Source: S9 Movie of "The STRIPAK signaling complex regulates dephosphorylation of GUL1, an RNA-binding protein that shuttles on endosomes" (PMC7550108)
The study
The authors work with the filamentous fungus Sordaria macrospora. They study GUL1, an RNA-binding protein related to yeast Ssd1, in connection with the STRIPAK phosphatase and kinase signalling complex. They use phosphoproteomics, deletion and phospho-site mutants, and live fluorescence imaging of tagged proteins.

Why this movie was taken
It is one of a set in which GUL1 is filmed together with a second tagged protein in living hyphae. Here GUL1 is fused to DsRed (red) and the poly(A)-binding protein Pab1 to GFP (green); in the merged image, overlap looks yellow to orange. For co-localization, two strains were grown together on medium-coated glass slides so that hyphae could fuse and carry both markers. The paper describes simultaneous two-colour detection with a 63x objective. No drug treatment is mentioned. One merged panel shows a length of hypha; which end is nearer the tip is not stated. Scale bar 10 µm. About 150 frames, 150 ms exposure; the printed clock, in seconds, runs from 0 to 14.927, about 0.1 s per frame, which does not match the stated exposure.

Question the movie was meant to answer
How are the GUL1 and Pab1 signals distributed in the hypha over time, and how do they relate to each other?

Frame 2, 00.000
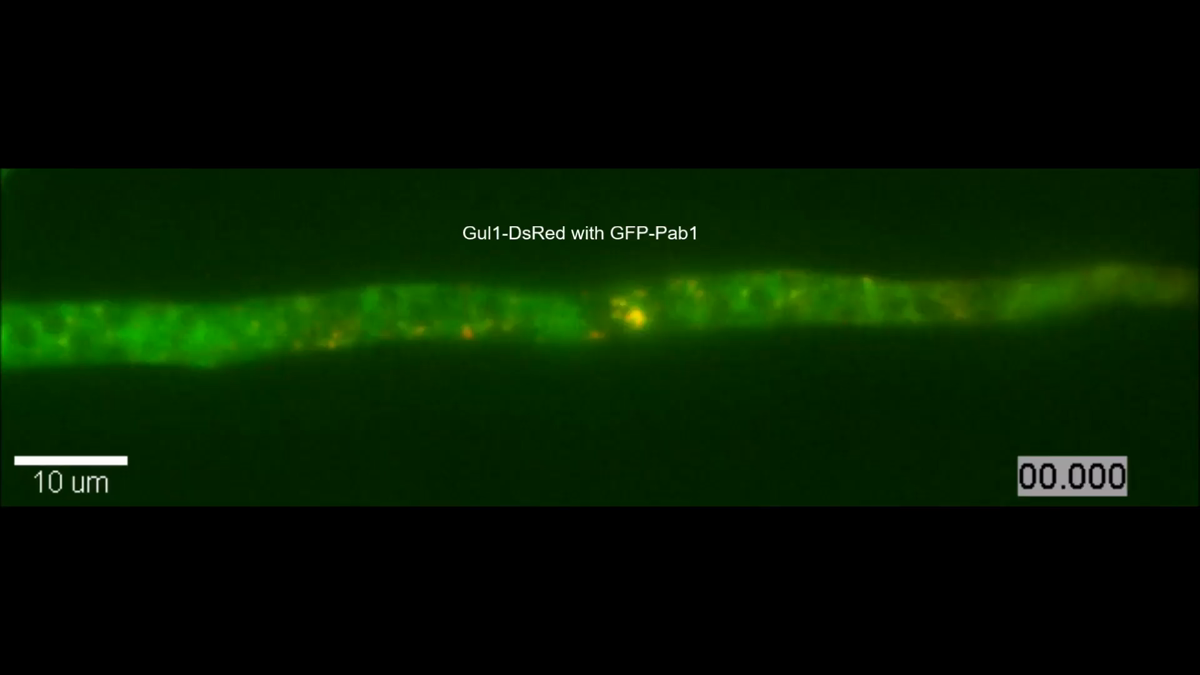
This hypha is a tube of shared cytoplasm, about 5 µm wide, in which mRNAs are stored, translated and carried over long distances. Pab1 binds poly(A) tails, so GFP-Pab1 reports mainly where mRNA-protein complexes are. GUL1 resembles yeast Ssd1, which binds selected mRNAs, many encoding cell-wall proteins, and restrains their translation (PMC3897418). In other fungi, such complexes can ride on endosomes moved along microtubules by motors (PMC4148197), or gather in stress granules. Filming both proteins tests whether GUL1 shares particles with Pab1, and whether those particles move.

At the start, most Pab1 is spread through the cytoplasm, as expected for a protein on a large mRNA pool, and it is excluded from rounded spaces that are probably nuclei or vacuoles. GUL1 is more concentrated in small particles scattered along the hypha. Most also carry at least a weak local Pab1 peak, far more often than chance placement would give, but several near the cell edge are dominated by GUL1, so the two proteins are mixed in unequal amounts. The strongest joint signal is a cluster of a few micrometres beside a Pab1-poor gap in the cytoplasm. The cluster could be an mRNA-protein assembly, but a vacuolar aggregate or autofluorescence could look the same, and the gap could be a vacuole or a septal region. One frame cannot show movement.

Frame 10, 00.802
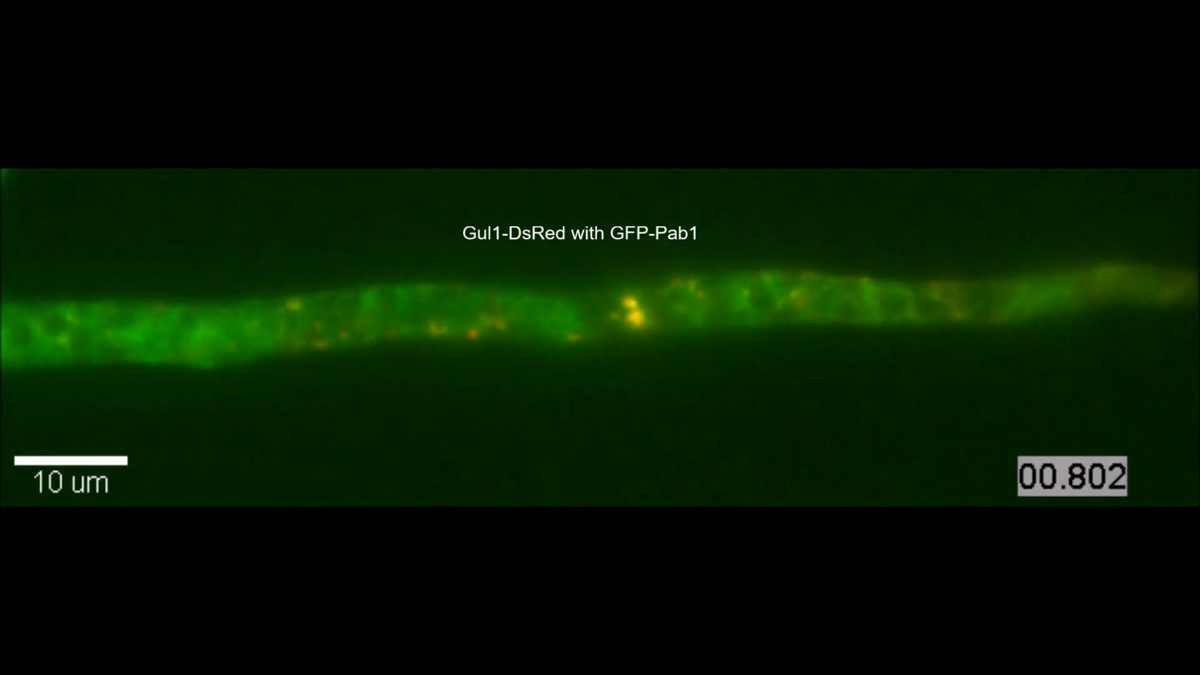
The hypha moves several GUL1 particles along its length, in both directions, while most of its contents stay nearly in place. A GUL1-rich particle at the cell edge beside the large cluster shifts stepwise away from it, covering about 2 µm in 0.8 s, or roughly 2.5 µm/s. Across the gap, near the same edge, two small mixed spots move toward each other, closing from about 2.5 to 1 µm apart in the second half of the interval. Bulk cytoplasmic flow cannot drive opposite runs, and a bright GUL1 particle beside them drifts only a few tenths of a micrometre while the Pab1-poor rounded spaces barely move. Such speed and persistence suggest motor-driven transport. In Neurospora, GUL1 aggregates move in a microtubule-dependent way (PMC10512220), but no track is visible here. The particle that leaves the cluster looks more mixed at the end, yet it lies over diffuse Pab1, so this does not prove that Pab1 rides with it.

The cluster stays put while its spots rearrange into a tighter group. This suggests loosely held, mobile parts, although movement through focus could look similar.

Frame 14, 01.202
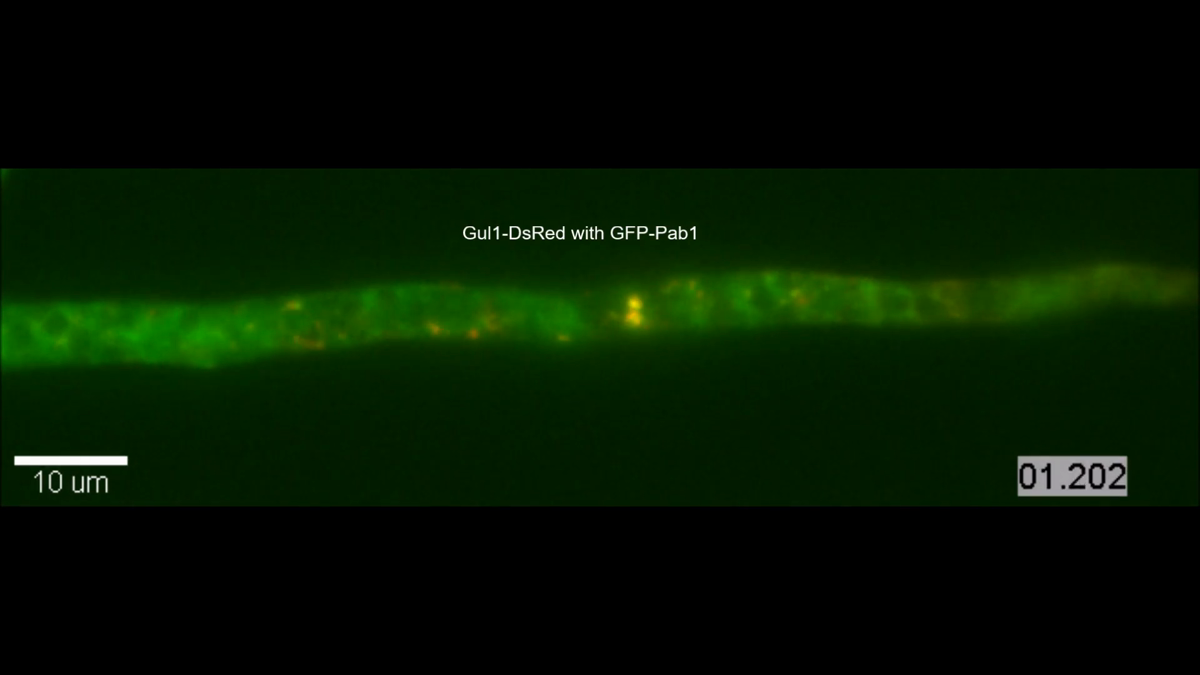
The hypha keeps most of its GUL1 particles in place while the edge particle beside the cluster continues its run. That particle moves about another 0.7 µm away from the cluster in 0.4 s, close to 2 µm/s and in the same direction as before. A direction held for over a second weakens free diffusion as the cause and fits motor-driven transport, though no track or motor is labelled. Other GUL1 particles at the same cell edge stay almost still, so only some GUL1 is in transit; the rest is probably tethered or waiting for a carrier.

The cluster has resolved into two bright spots lying side by side across the hypha, while its weaker part next to the Pab1-poor gap has faded. Its parts are evidently still shifting relative to each other, but fading could mean regrouping or leaving focus. Both spots keep the mixed GUL1 and Pab1 signal, and diffuse Pab1 keeps its overall pattern, so the overlap remains partial.

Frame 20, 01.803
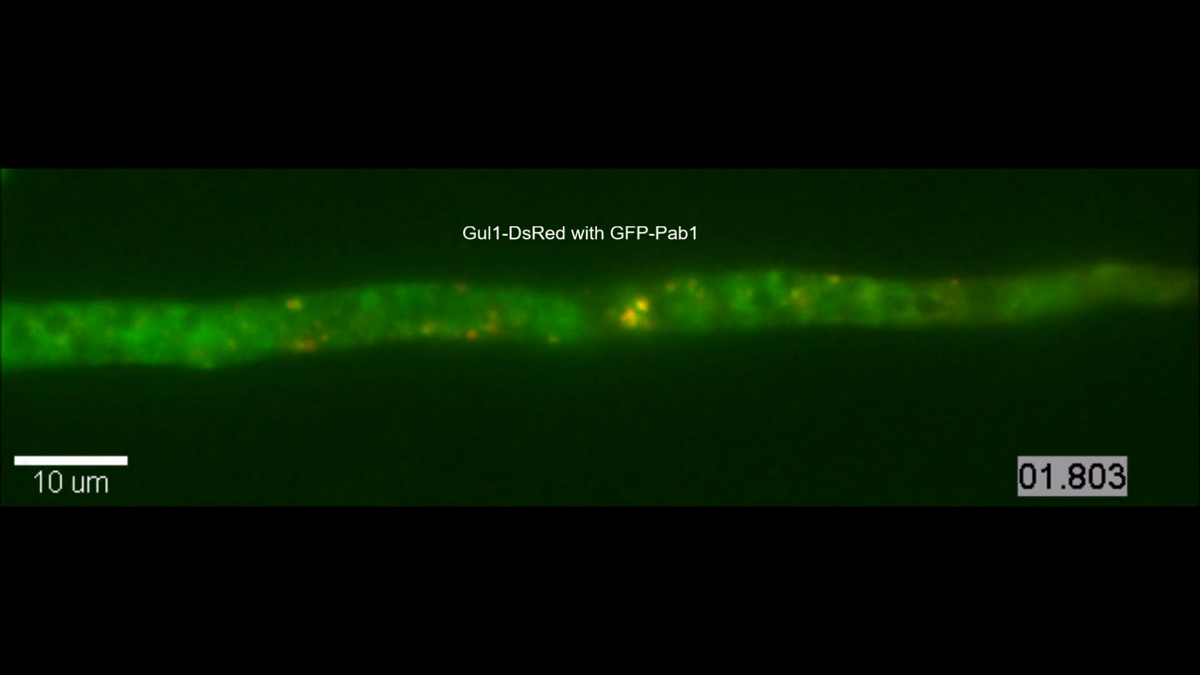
The hypha's travelling GUL1 particle slows: the edge particle moves less than 1 µm farther from the cluster in 0.6 s, mostly early on, then nearly stops. Its average falls to about 1 to 1.5 µm/s, below its earlier pace. A fast run followed by a pause is common in motor-driven transport, where a carrier can detach, meet an obstacle or be pulled by opposing motors; which applies here cannot be told. Nearby GUL1 particles at the same edge hardly shift, again arguing against bulk flow.

The cluster opens from two bright spots into a loose group of about three, its upper spot moving roughly 0.7 µm away from the Pab1-poor gap. All keep mixed GUL1 and Pab1 signal, so the cluster is probably several separate bodies held near one site rather than one solid aggregate, although focus may contribute. Farther along, a small mixed spot brightens at the opposite cell edge and persists, probably by arriving or entering focus rather than assembling so quickly.

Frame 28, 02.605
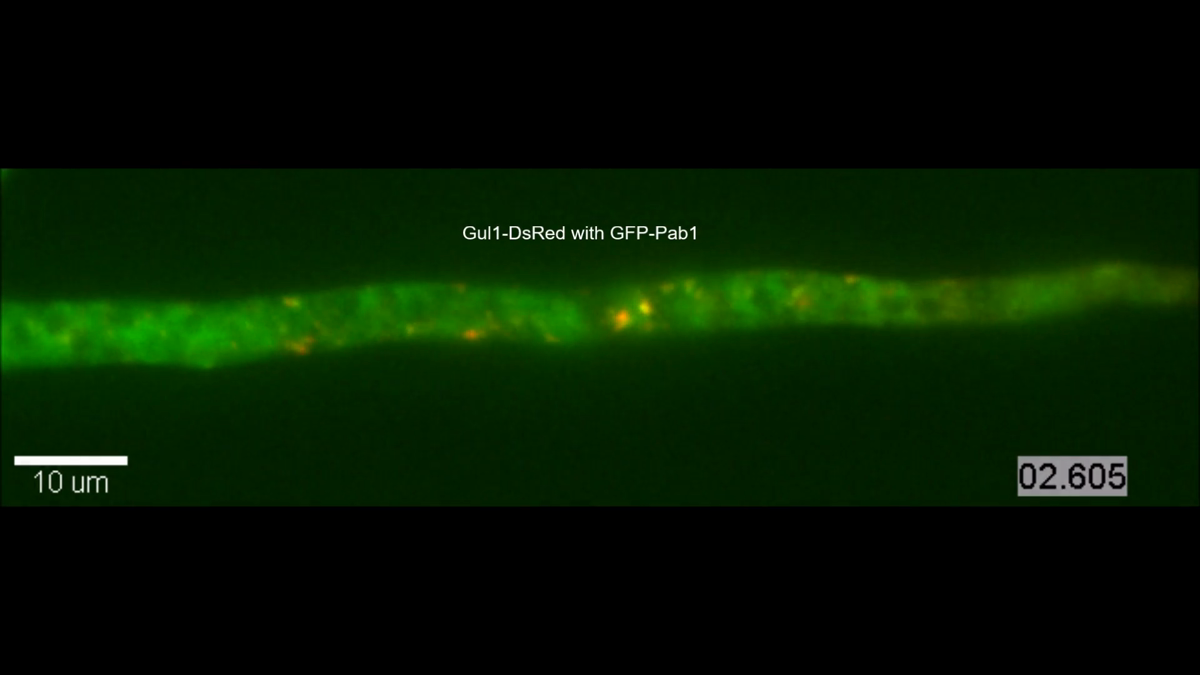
The hypha now carries a second GUL1 particle over a distance. At the cell edge, roughly 17 µm from the cluster on the side away from the Pab1-poor gap, a GUL1-rich spot moves about 1.5 µm farther from the cluster in 0.8 s. It starts slowly, then averages about 2 µm/s, similar to the earlier run. The Pab1-poor rounded spaces scarcely shift, so it is probably motor-driven too. It keeps some mixed signal, but the Pab1 haze around it still prevents saying that they travel together.

On the gap's other side, one bright edge GUL1 particle stays put while smaller mixed spots pass it in opposite directions. One runs about 1.4 µm away from the gap and another nearly 2 µm toward it, so the group that thins out beside the bright particle is losing members by transport rather than only by leaving focus. Opposite runs past a fixed neighbour rule out flow as their common cause.

The cluster goes from about three spots to two, now roughly 2.4 µm apart, supporting separate bodies over one solid aggregate. The spot nearer the gap becomes more GUL1-dominated while the other stays mixed; a change of focus could explain this as easily as Pab1 loss.

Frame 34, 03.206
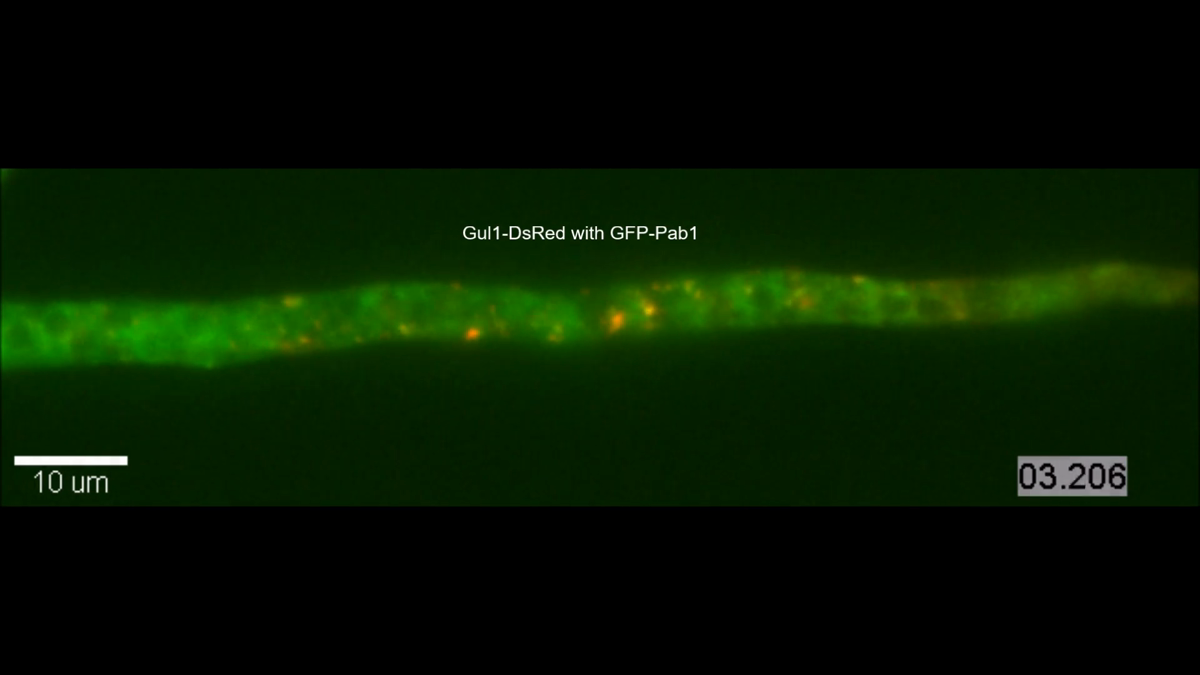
The hypha's second travelling GUL1 particle has largely paused: it creeps only about 0.5 to 0.7 µm farther from the cluster, averaging about 1 µm/s. Both tracked particles have now slowed after a fast run, which fits intermittent motor-driven transport better than steady flow, since the Pab1-poor rounded spaces stay in place. Other carriers are still running: across the gap, a small mixed spot keeps moving toward it, about 1.6 µm in 0.6 s.

The cluster's two bodies separate from about 2.4 to 3 µm, each shifting slightly away from the other. Both now look more GUL1-dominated, but DsRed brightens by about a fifth along the whole hypha while diffuse Pab1 changes by only about 5%, so part of this shift belongs to the recording. Pab1 signal does weaken locally in the outer body, by loss or by leaving focus.

The persistent edge GUL1 particle across the gap becomes rounder and brighter but hardly moves. Its GUL1 and Pab1 signals both rise by about half, more than the general DsRed rise, probably by its parts gathering or coming into focus. Farther from the gap, an elongated edge patch breaks into several weaker spots, suggesting neighbouring particles that disperse or leave focus. Small mixed spots remain elsewhere, so the overlap is still partial.

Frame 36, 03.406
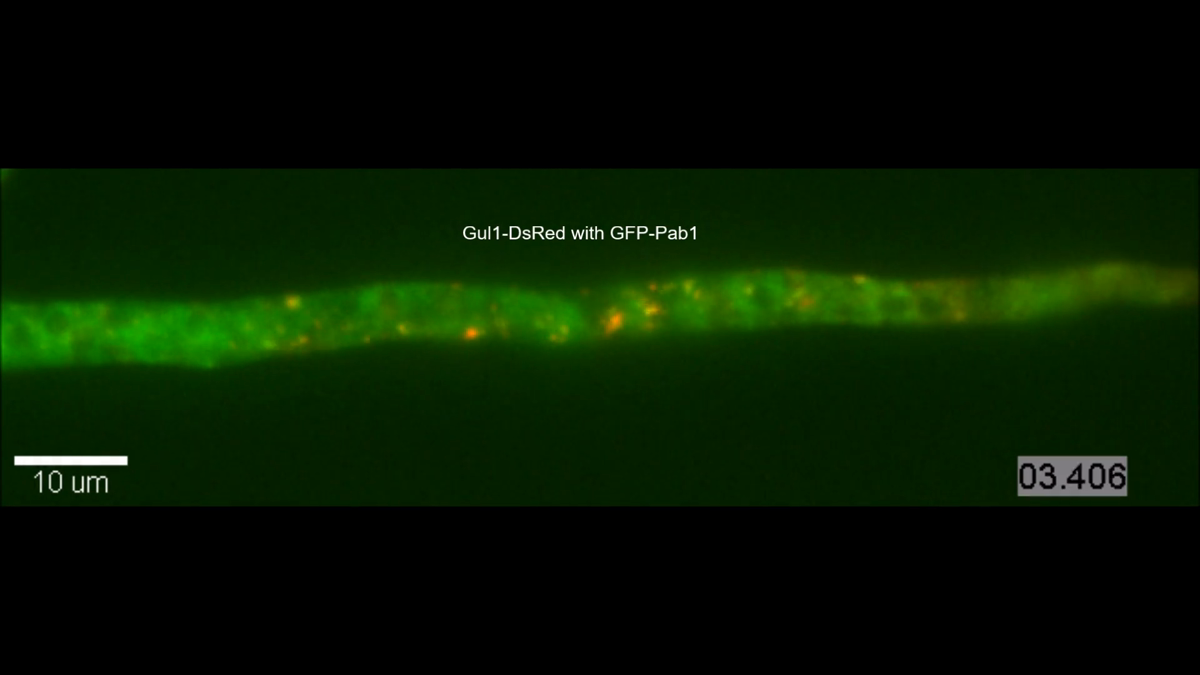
The hypha holds nearly all of its GUL1 in place over this 0.2 s. The second travelling particle stays paused within about 0.2 µm, and the bright edge particle across the gap does not move. At its earlier 2 µm/s, the traveller would have gone about 0.4 µm, so the pause looks real but is still short. The Pab1-poor rounded spaces are also still, so there is no sign of bulk flow.

The clearest activity is again in the cluster, whose two bodies spread from about 3 to 3.5 µm apart. The one nearer the gap lengthens slightly toward it, while the other flattens and looks less compact. Continued separation in the same direction supports independently mobile bodies, perhaps pulled by motors or nudged by moving organelles, though focus may alter their outlines. GUL1 still dominates the body nearer the gap, while its partner and many small particles remain mixed, so there is no new evidence that Pab1 joins or leaves.

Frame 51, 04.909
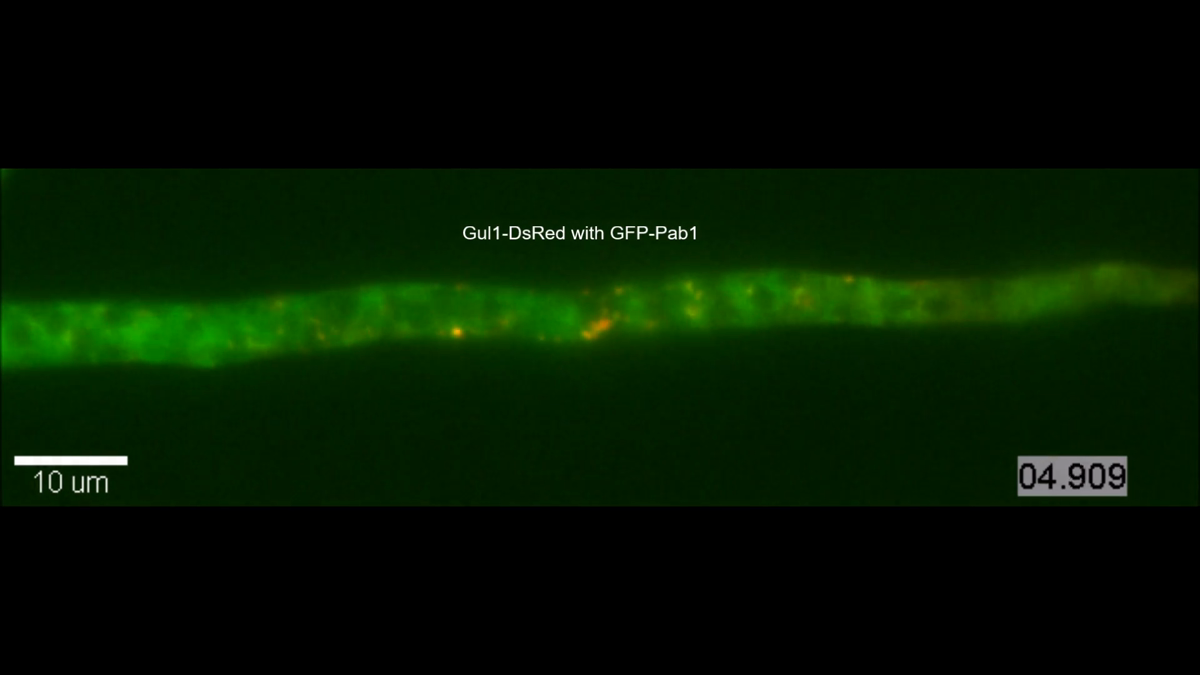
The hypha splits the cluster's outer mixed body and sends its parts both ways. One spot travels nearly 4 µm away from the Pab1-poor gap and the other about 3 µm toward it, at roughly 2 to 2.7 µm/s. Another spot at the upper edge also runs about 3 µm toward the gap, while a mixed pair nearby stays put. Opposite runs past stationary neighbours rule out bulk flow as a common cause and strongly suggest motors. In the outgoing spot the GUL1 and Pab1 peaks stay within about 0.1 µm of each other over the whole run, so joint transport is now well supported, though binding is not shown.

The GUL1-dominated body shifts about 1.1 µm into the gap at under 1 µm/s, and two mixed spots from the far side run into the gap to meet it. They end touching as one elongated mass, by clustering or close passage. The gap is therefore no complete barrier, though a septal pore remains possible. Across the gap, the bright edge particle that had stayed still since the start sets off near 4.2 s and moves over 1 µm away from the gap. The second traveller has reversed by about 1 µm, much more slowly.

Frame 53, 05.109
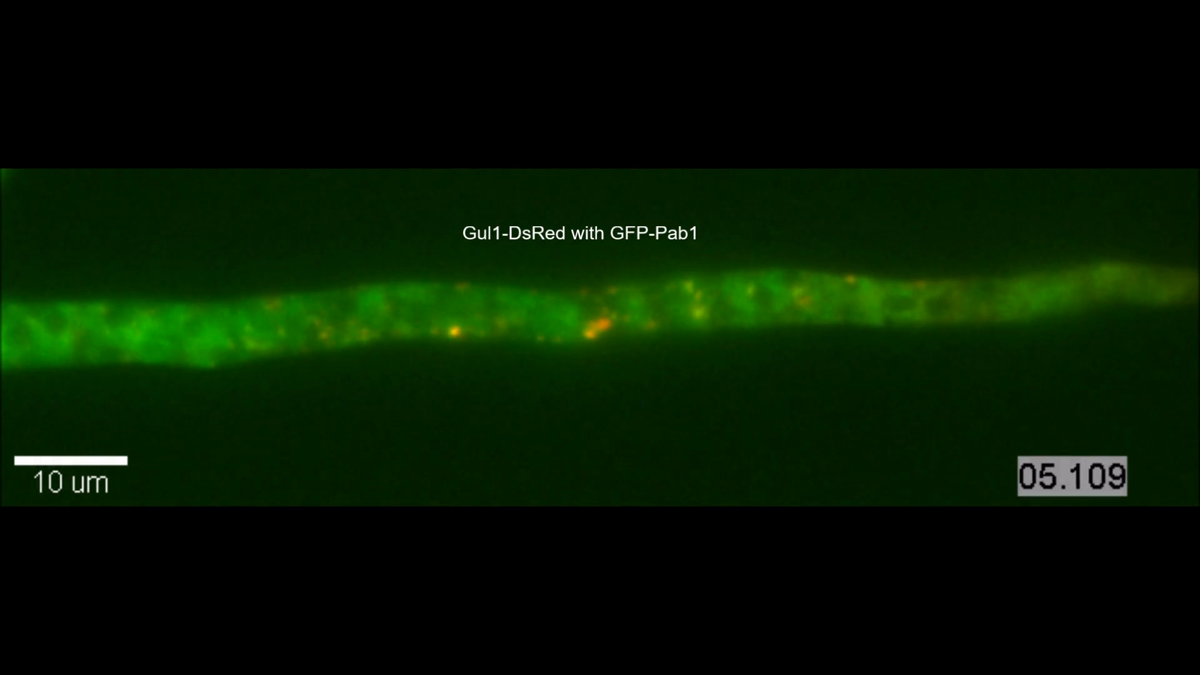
The hypha holds its newly formed joint mass in the gap: the GUL1-rich elongated body keeps its position and tilt across the cell for another 0.2 s and becomes slightly more compact. Had its parts been passing at about 2 µm/s, each would have moved roughly 0.4 µm, so lasting contact now looks somewhat more likely than chance passage. Docking at a shared site or a brief pause of the carriers could both explain it, and overlap at different depths remains possible.

Transport continues nearby. The small mixed spot at the upper edge moves about 0.5 µm farther toward the gap, at 2 to 3 µm/s, while the outgoing mixed spot from the cluster runs about as far in the opposite direction, passing beneath the stationary mixed pair. The bright edge particle across the gap continues its own run at little over 1 µm/s, and the second traveller is essentially still. Runs and pauses therefore coexist within a few micrometres, as expected if each carrier is controlled individually. The diffuse Pab1 pattern is unchanged, and overlap remains partial.

